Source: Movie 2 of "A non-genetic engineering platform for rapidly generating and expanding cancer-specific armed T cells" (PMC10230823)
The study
The authors culture human blood mononuclear cells with IL-2 and a bispecific antibody (BsAb). One arm binds CD3 on T cells, the other binds PSMA, a prostate cancer surface antigen. T cells carrying the antibody are called BsAb-armed T cells. Four antibody formats are compared with each other and with T cells cultured with the conventional anti-CD3 antibody OKT3.

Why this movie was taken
It is one of a set filming T cells with prostate cancer cell lines (LNCaP or PC-3). Here T cells armed with the Fab-scFv format are co-cultured with LNCaP cells, which are PSMA-positive. LNCaP cells were seeded in a 96-well plate; 24 h later T cells were added at two per cancer cell, at 37 °C. Single grey transmitted-light view, no fluorescent marker; nothing in the frames labels the cell types. Images every 5 min for 10 h (Cytation 3 reader); the file repeats frames (about 120 distinct). No clock or scale bar; magnification not given.

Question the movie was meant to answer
How do the armed T cells and the LNCaP cells behave, in position, movement and appearance, during co-culture?

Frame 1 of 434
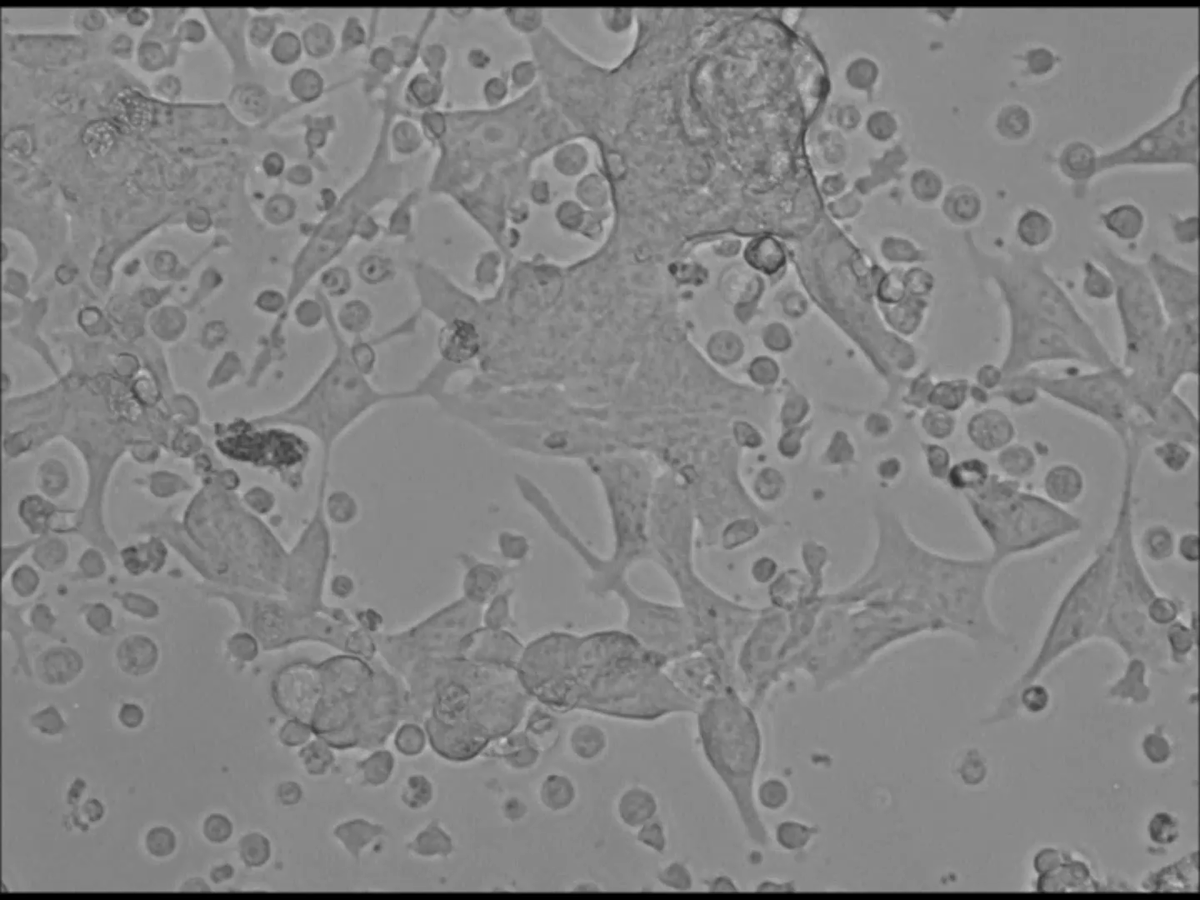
Two populations share this well: LNCaP prostate cancer cells, which adhere and display PSMA, and blood-derived T cells carrying a Fab-scFv antibody. Nothing labels them, so I assign identity by form. The large, flat cells with long tapering processes, joined into sheets and piled clumps, are almost certainly LNCaP; the many small cells between them are mostly T cells.

The antibody lets a T cell bypass its receptor's normal need for a peptide-MHC match. One arm holds CD3 and the other PSMA, so contact should cluster CD3 and trigger signalling. In other work, such T cells stop, form a synapse and release perforin and granzymes, and targets then round up, bleb or swell over minutes to hours. The movie tests whether T cells gather on the cancer cells and whether those cells then lose their hold.

At the start, most LNCaP cells remain spread and anchored, so the layer is largely intact. T cells are dispersed, many single and round in the open spaces, though some are tapered or angular, suggesting crawling, and a few small groups already touch cancer cell edges. A dark granular clump and some rough, refractile bodies are probably dead or dying cells, present before any killing can be credited to this encounter.

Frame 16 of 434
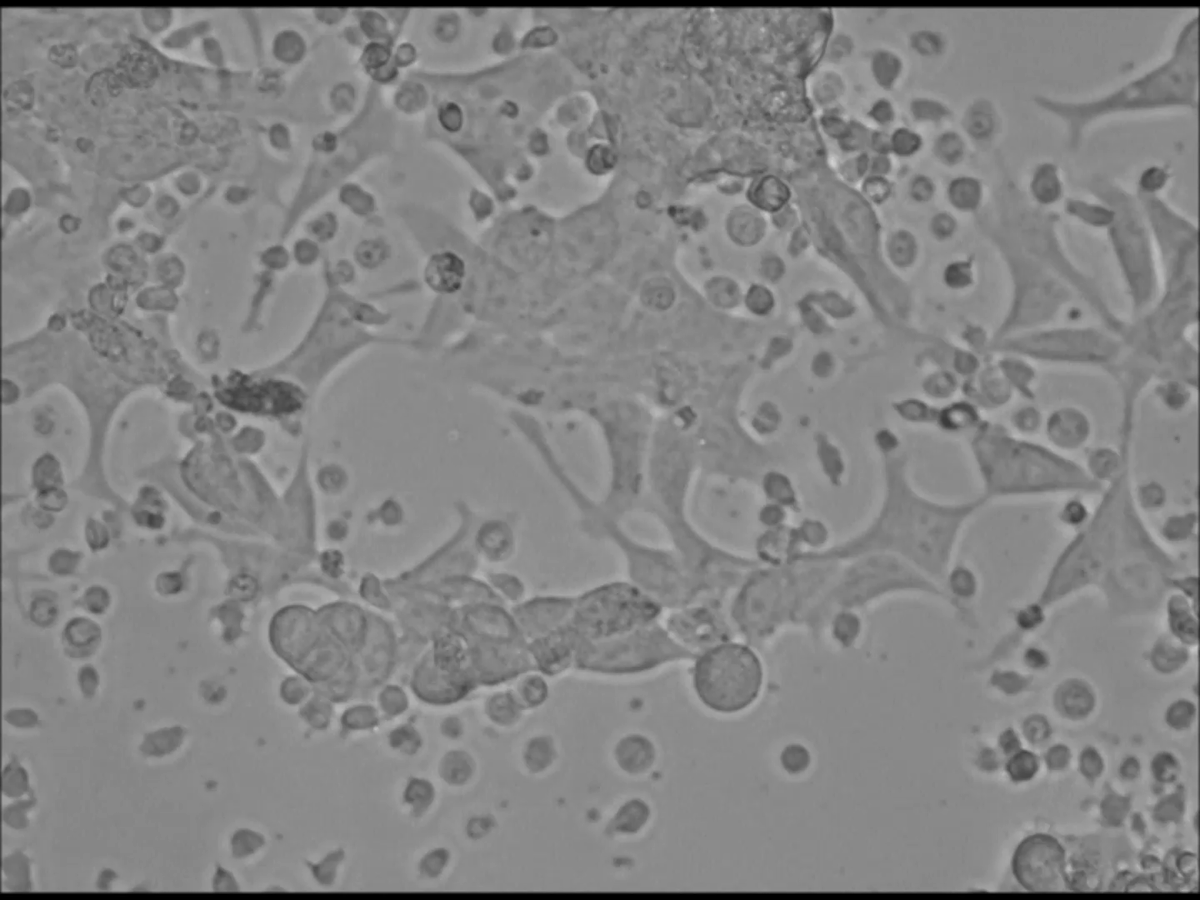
Over about 20 minutes the T cells search and the LNCaP layer largely holds. Most T cells have changed position or shape between images, many becoming tapered, as crawling lymphocytes do. More of them now sit beside the large upper clump, while a pair at the tip of a spindle-shaped LNCaP cell stays in place. The T cell at the tip of a tapered cancer cell near the upper edge has left, so not every contact becomes a lasting hold.

The clearest response is one LNCaP cell at the edge of the lower clump. It draws in its long tail, becomes oval and then a smooth sphere, and stays round and attached. This means it has released most substrate adhesions and its cortex has tightened. Entry into mitosis could do this, as could early injury; without blebbing or an evident attached T cell, I cannot call it killing. A second large sphere appears beside the lower corner clump, with equally uncertain cause.

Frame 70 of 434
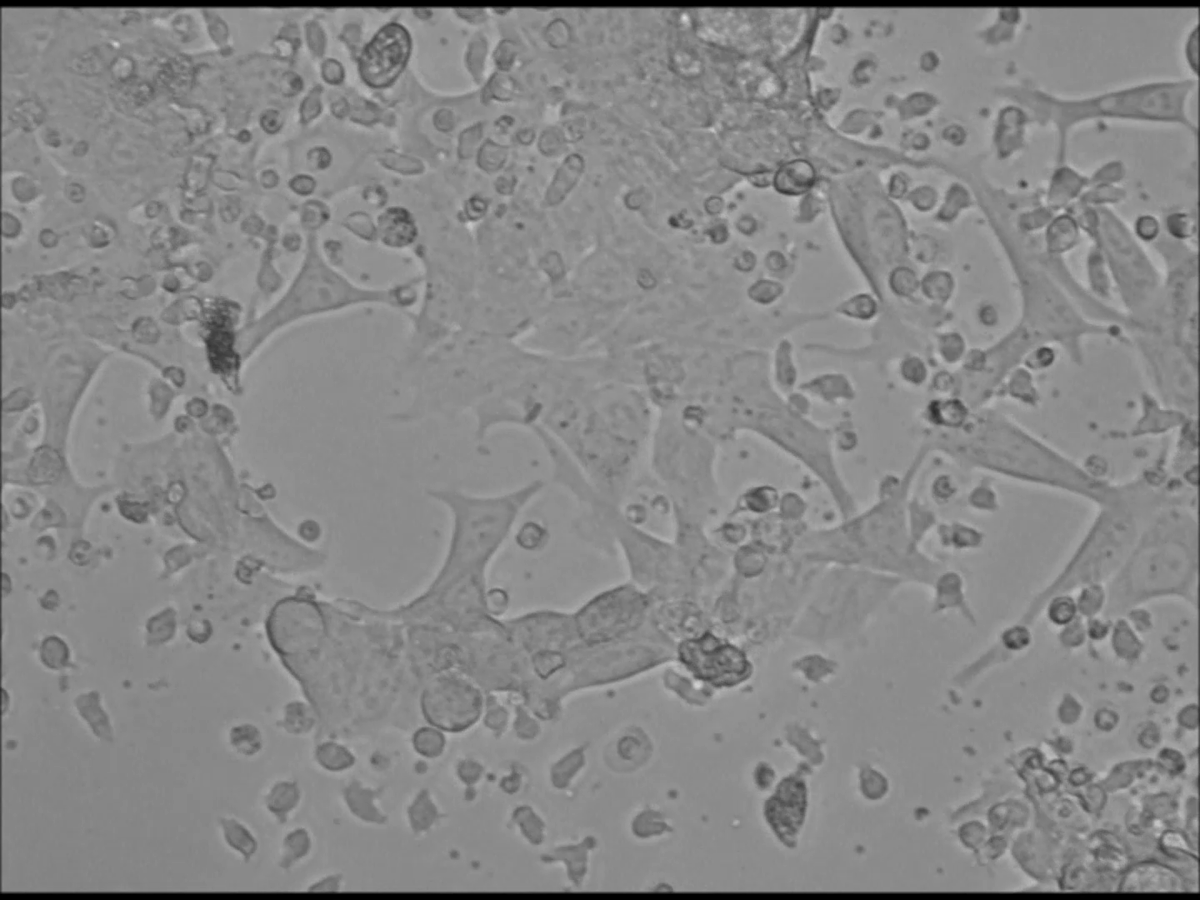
Over roughly 75 minutes one LNCaP cell divides and its daughters then fail, while most of the layer stays alive and mobile. The sphere beside the lower clump stays smooth for the first 25 minutes or so, then within five minutes becomes two equal round lobes. Rounding for about 35-40 minutes followed by an even split is what mitosis and cytokinesis look like. The pair does not re-spread. After about 20 minutes of flattening together, with a small cell pressed on it, it shrinks abruptly into a dark, knobbly, blebbing mass. Death of both daughters soon after division is likely; T cell killing is plausible, but no synapse is resolved and failed division could also do this.

Neighbouring LNCaP cells still extend and withdraw processes, and the bulging lower clump has largely flattened. More T cells look polarised, and they gather around the lower corner clump. A small dark body stays at a spindle cell's tip without that cell rounding, but it never crawls, so it may be a dead cell and says little about T cell contact.

A large granular cell travels from among the cancer cells into open space, tapered as if crawling. It is perhaps a debris-laden monocyte or macrophage, so dark granularity alone, which I earlier read as probable death, is not reliable evidence of it.

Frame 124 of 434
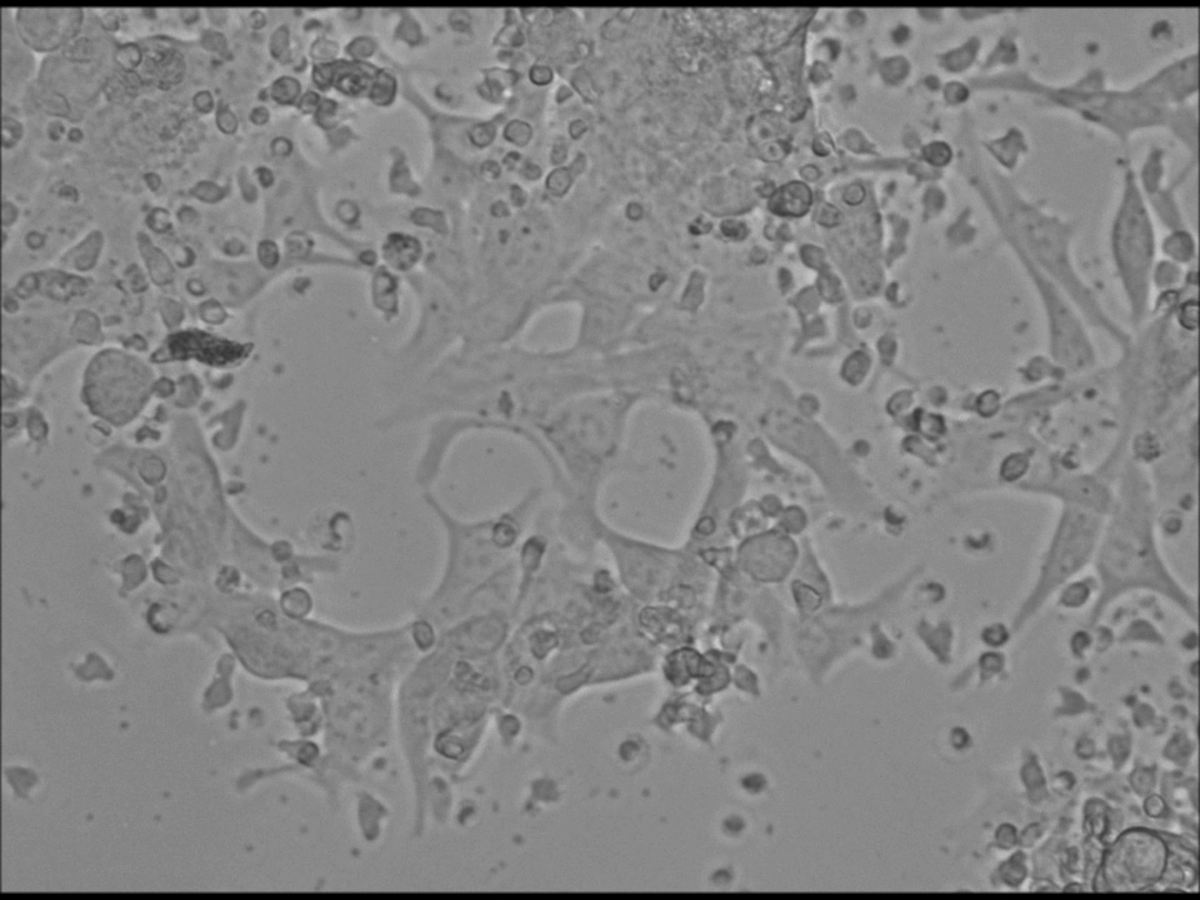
Over about 75 minutes an LNCaP cell completes division beside T cells, while the layer begins to lose its continuity. Right of the central sheet, a spread cell draws into a smooth sphere, shows a faint band across its middle like a metaphase plate, and about 30 minutes later splits into two. One daughter flattens within about 10 minutes and the other stays domed. Small cells, probably T cells, touch it throughout, so their contact did not block mitosis or re-spreading.

A second sphere, at the left edge, replaces a spread cell late and quickly and stays smooth, with T cells nearby. Mitotic rounding is now the simplest reading, though early injury could look the same.

Gaps open within the central sheet and widen steadily as LNCaP cells draw into curved bridges. In the lower clump, bulges give way to spread outlines with new processes. Small cells form groups on cancer cell edges and around the dark, knobbly body, while slightly fewer remain in the lower open space. Contact-induced arrest could contribute, but they also gather on apparent debris, so general adhesion may explain it. The large crawling granular cell leaves view, so its fate is unknown.

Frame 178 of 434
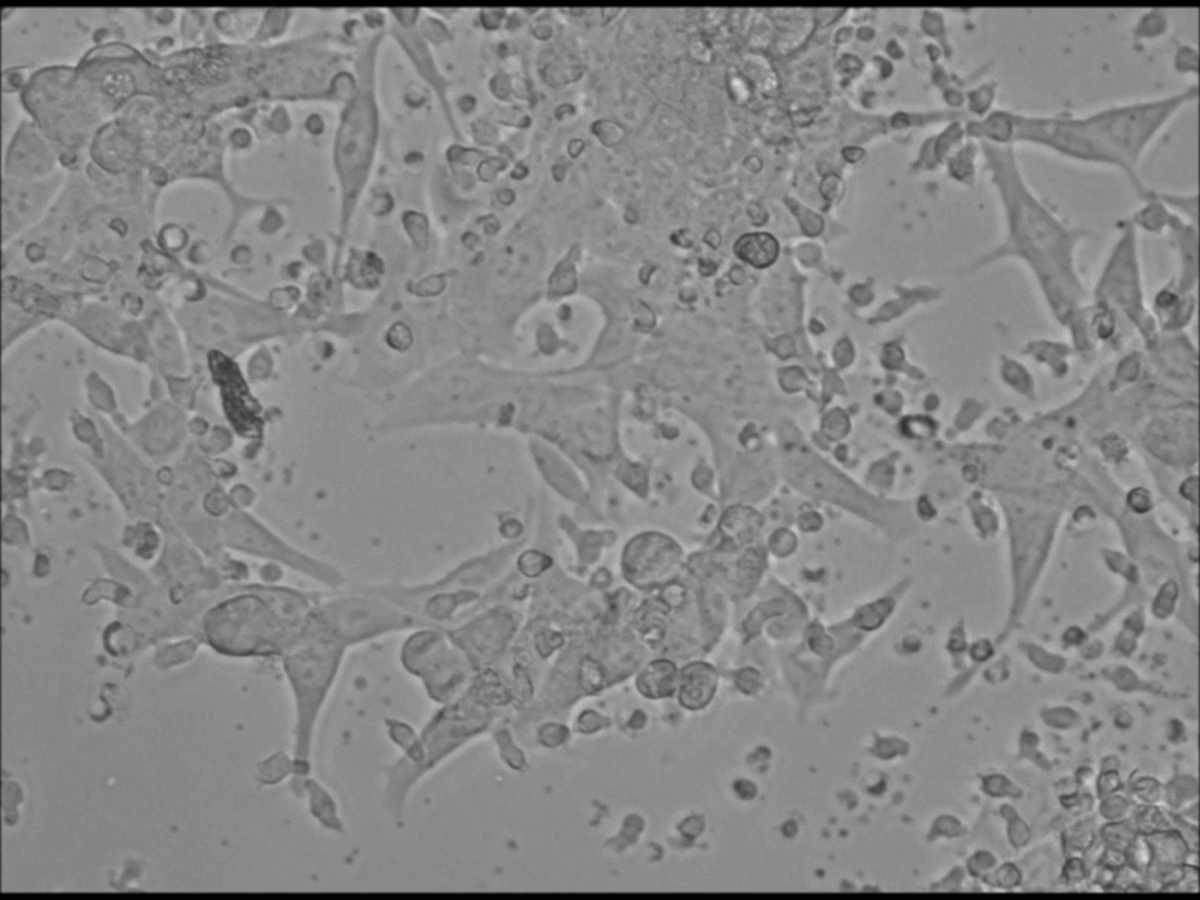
LNCaP cells are dividing: over these roughly 75 minutes several round up, split and re-spread, so the layer is proliferating more than it is dying. At the right edge of the upper clump, one cell draws into a sphere with small cells against it, shows a band across its middle, furrows after about 20 minutes and becomes two cells that flatten along the clump over the next half hour. The sphere at the left edge narrows to a figure of eight and gives two oval cells that spread there. In the lower clump another sphere is furrowing as the interval ends, and one above it is round with a faint central band. At the upper left, several more spheres appear and at least one seems to split. T cells touch some of these cells, so contact did not stop division.

The thin LNCaP bridges below the central sheet detach, merging gaps into one larger opening, probably through tension and lost adhesion. Elsewhere, a spindle cell extends a side process, with T cells grouped at its lower end.

T cells gather in the lower corner clump. The dark knobbly body resolves into two similar round bodies that do not spread, consistent with the two daughters that collapsed earlier.

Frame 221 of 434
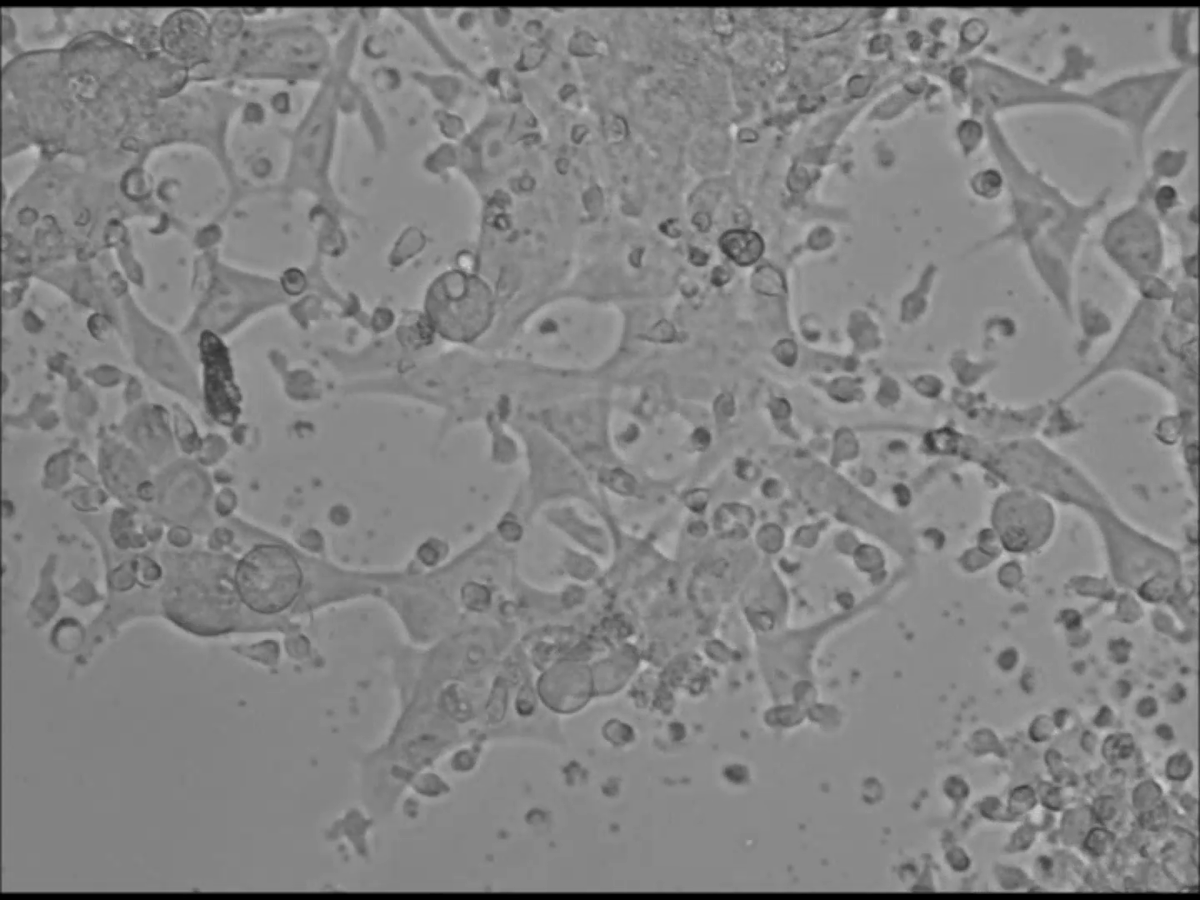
Over about an hour, LNCaP cells go on dividing in the lower clump while an earlier pair of daughters finally breaks up. The furrowing sphere there becomes two cells that flatten within about 20 minutes, and the one above it splits and re-spreads just as fast. A third rounds for about 20 minutes with bright inclusions, then becomes two overlapping pale spheres.

Beside them, the dark paired bodies persist about 45 minutes, then give way within about 10 minutes to grape-like fragments. Apoptotic break-up of those two daughters fits, and is the clearest death so far; whether T cells caused it is not visible.

More cells round late. At the right, a tapered cell below the branched sheet keeps its long tail for most of the interval, then becomes a large smooth sphere within about 10 minutes, with small cells against it. Another forms at the left of the central sheet, containing a clear vacuole-like area, and one persists in the left part of the lower clump. Entry into mitosis fits all three, given their neighbours; membrane damage remains possible.

T cells keep crawling and clustering along cancer cell edges, yet many contacted cells remain spread or divide, so contact rarely leads to visible harm.

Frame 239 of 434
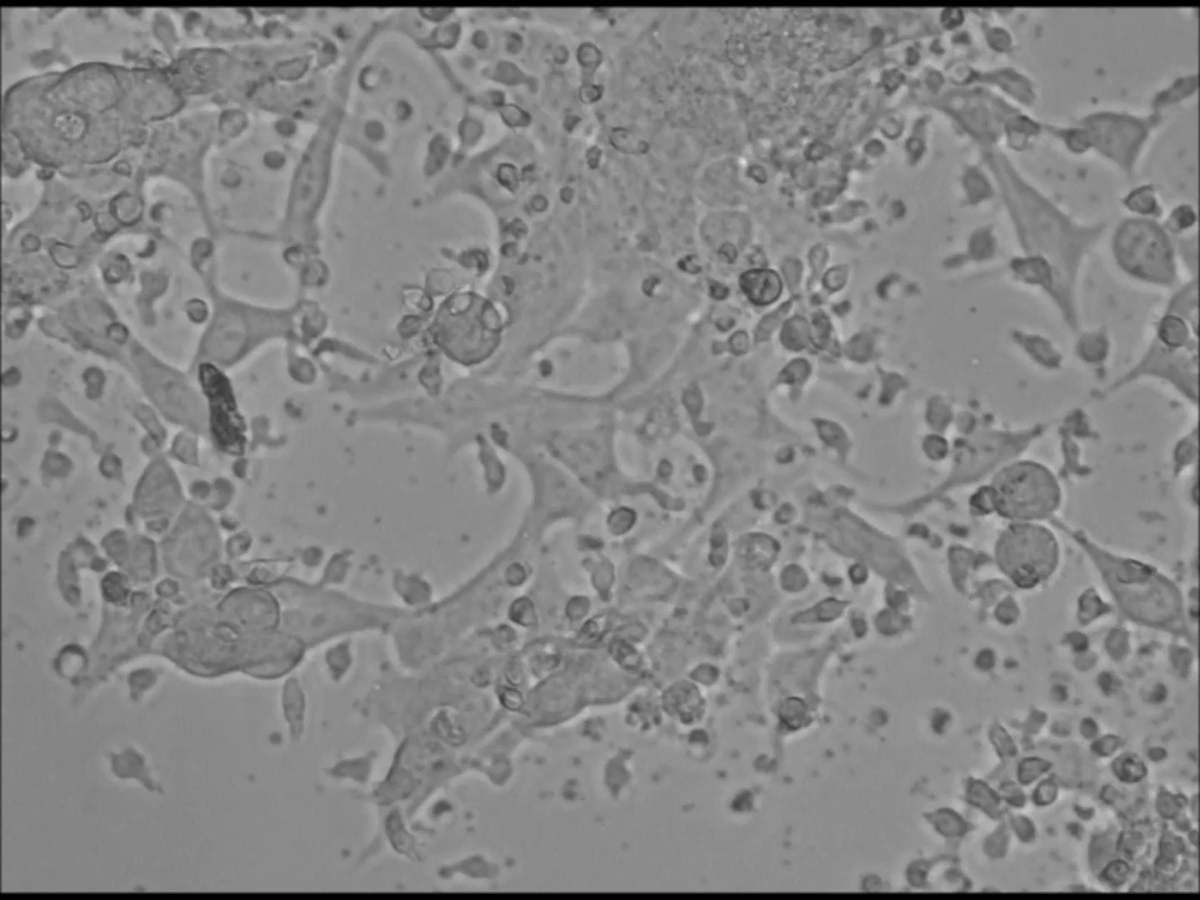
LNCaP cells keep rounding and dividing over this 25 minutes or so. The sphere in the left part of the lower clump splits early into two lobes that settle apart on the clump, and the overlapping paired spheres farther right flatten into a smooth, elongated outline, as daughters re-spreading after division would.

At the right, the elongated cell above the earlier sphere thickens, withdraws its ends and becomes a second large sphere within about 15 minutes, with a small dark body still pressed against it. That body has sat there without crawling, so it may be debris and not an attacking T cell. Mitotic entry is the likelier cause of the rounding, though injury cannot be excluded.

The first right-hand sphere and the vacuolated one beside the central sheet both stay round throughout. Pale, irregular small cells or vesicles lie against the vacuolated cell; they could be blebs, but neighbouring lymphocytes out of focus look similar. In the lower left clump, granular small bodies collect beside a spread LNCaP cell and end as a darker, angular mass, possibly a dying cell.

More T cells gather near the dark round body in the central sheet, but many others keep crawling.

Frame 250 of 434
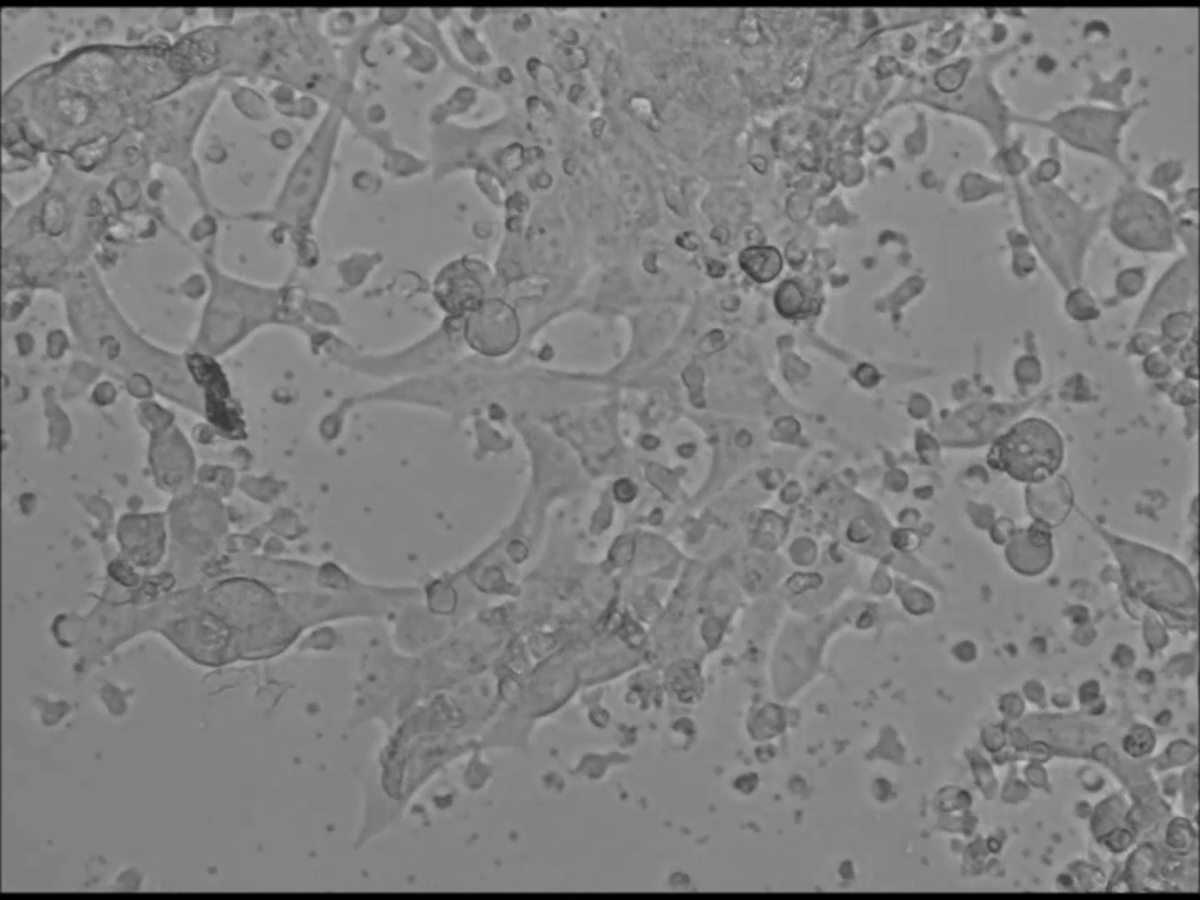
Two rounded LNCaP cells divide within about 15 minutes, after roughly 35-40 minutes as spheres. At the right, the lower sphere stays large at first and then, between one image and the next, becomes two bodies of similar size, one paler and one denser, with a small dark body at their junction. The vacuolated cell by the central sheet does the same, giving a pale sphere and a more granular one. The pale partners resemble blisters, so membrane lifting after perforin damage is an alternative, but two cells of near-equal size from one sphere fits cytokinesis better. Some of the granular look may come from a speckled body that already lay beside this cell.

The upper right sphere keeps its size, with bright spots and granules inside and the dark body still at its side; it is probably also in mitosis, though injury remains open. The tapered cell touching it shortens its long tail late in the interval.

Elsewhere, a spindle cell stays spread with a probable T cell at its tip, and an LNCaP cell extends from the lower corner clump. Probable T cells touch several of these cells without visible damage following.

